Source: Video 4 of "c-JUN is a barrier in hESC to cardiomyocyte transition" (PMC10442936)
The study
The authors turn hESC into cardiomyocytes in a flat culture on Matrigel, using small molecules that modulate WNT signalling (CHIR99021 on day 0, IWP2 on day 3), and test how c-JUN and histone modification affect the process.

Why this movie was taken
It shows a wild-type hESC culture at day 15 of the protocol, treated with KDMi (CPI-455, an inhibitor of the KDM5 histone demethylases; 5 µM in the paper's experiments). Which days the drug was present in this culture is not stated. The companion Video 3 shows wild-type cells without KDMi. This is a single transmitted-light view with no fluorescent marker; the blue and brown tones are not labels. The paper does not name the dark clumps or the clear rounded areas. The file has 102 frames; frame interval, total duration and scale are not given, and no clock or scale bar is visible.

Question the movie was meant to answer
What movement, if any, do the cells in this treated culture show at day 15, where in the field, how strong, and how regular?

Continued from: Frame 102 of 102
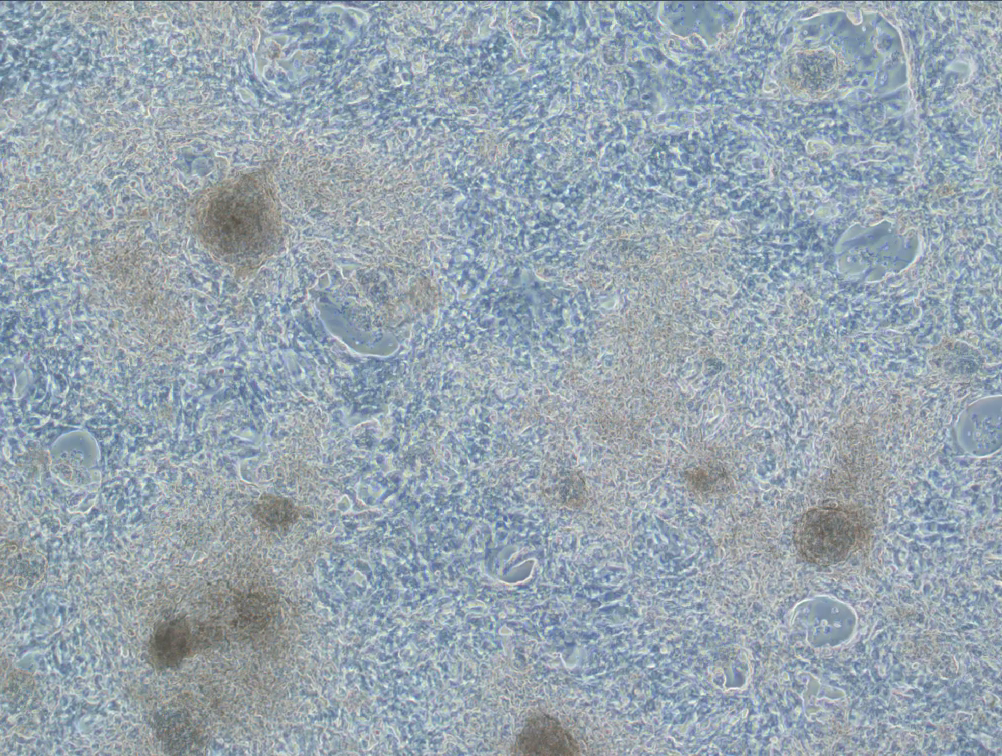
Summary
Most of this uneven, confluent sheet beats throughout the movie, probably because several groups of coupled cardiomyocytes contract in a repeating order. In cardiomyocytes generally, depolarisation raises calcium, sarcomeres shorten, and gap junctions spread the impulse; here the evidence is mechanical. A sequence of three beats repeats about every 9.9 frames. In the first (for example frames 61–63), the right-hand tissue dips and is then pulled up and outward. In the second (65–67), the lower sheet tightens and then the upper tissue pulls hard. In the third (58 or 68), a patch above the smaller right-hand mound contracts and draws the large mound inward. A short pause follows, near 10, 20, 30, 40, 50, 60, 70, 80, 90 and 99. Frame 1 lies near this relaxed state. Frames 36, 63, 76, 83, 96 and 102 are pulled states, not rest. No mound or clear area forms, collapses or tears, and resting positions do not drift noticeably.

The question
The movie answers where, how strong and how regular, but not the rate in seconds. Movement occurs over most of the field. It is strongest in the upper-centre and upper-right tissue, which shifts up to about 7% of the large right-hand mound's width from rest. That mound shifts up to nearly 4%, the upper-left mound about 2%, and the lower-left mounds about 1%. Local squeezing reaches about 4% of area just right of the upper-left mound. The timing is regular: the lower-left sheet is tugged 31 times, every 3.3 frames, and the three-beat sequence holds to the end, although the strength and path of the pull vary. Faster beating hidden by sparse sampling cannot be excluded. In the untreated companion movie, the main beat comes about every ten to eleven frames, mostly with one slower rhythm, and its largest displacements are similar. Frame intervals are not stated and each condition is one culture, so an effect of CPI-455 on rate or pattern cannot be concluded.

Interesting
Different regions follow different ratios. The lower-left sheet answers all three beats. The area right of the upper-left mound answers two, usually following the first closely and the second later, and misses the third. The patch above the smaller right-hand mound is squeezed strongly mainly on the third. Conduction with periodic block, or locked pacemakers, could explain this; 2:1 and 3:1 locking occurs in models based on human stem-cell-derived cardiomyocytes (PMC12900431). Confidence in the pattern is high and in the cause low; fast voltage or calcium imaging would test it.

The upper-centre tissue often swings right, up and then left within three frames (6–8, 16–18), which suggests a contraction crossing the sheet. The upper-left and right-hand mounds travel the same way during the upward pulls, so both are probably dragged toward tissue above and to the right. Confidence is moderate; denser sampling and cuts between regions would test it.

The clear area below the large mound widens by 2–3% in upward pulls and narrows by about 2% in inward ones, relative to rest (frames 63, 60 and 58). The layer therefore strains this soft structure, and contractile cells may lie mainly in the surrounding sheet. Confidence is moderate; troponin staining of the same field would test it.

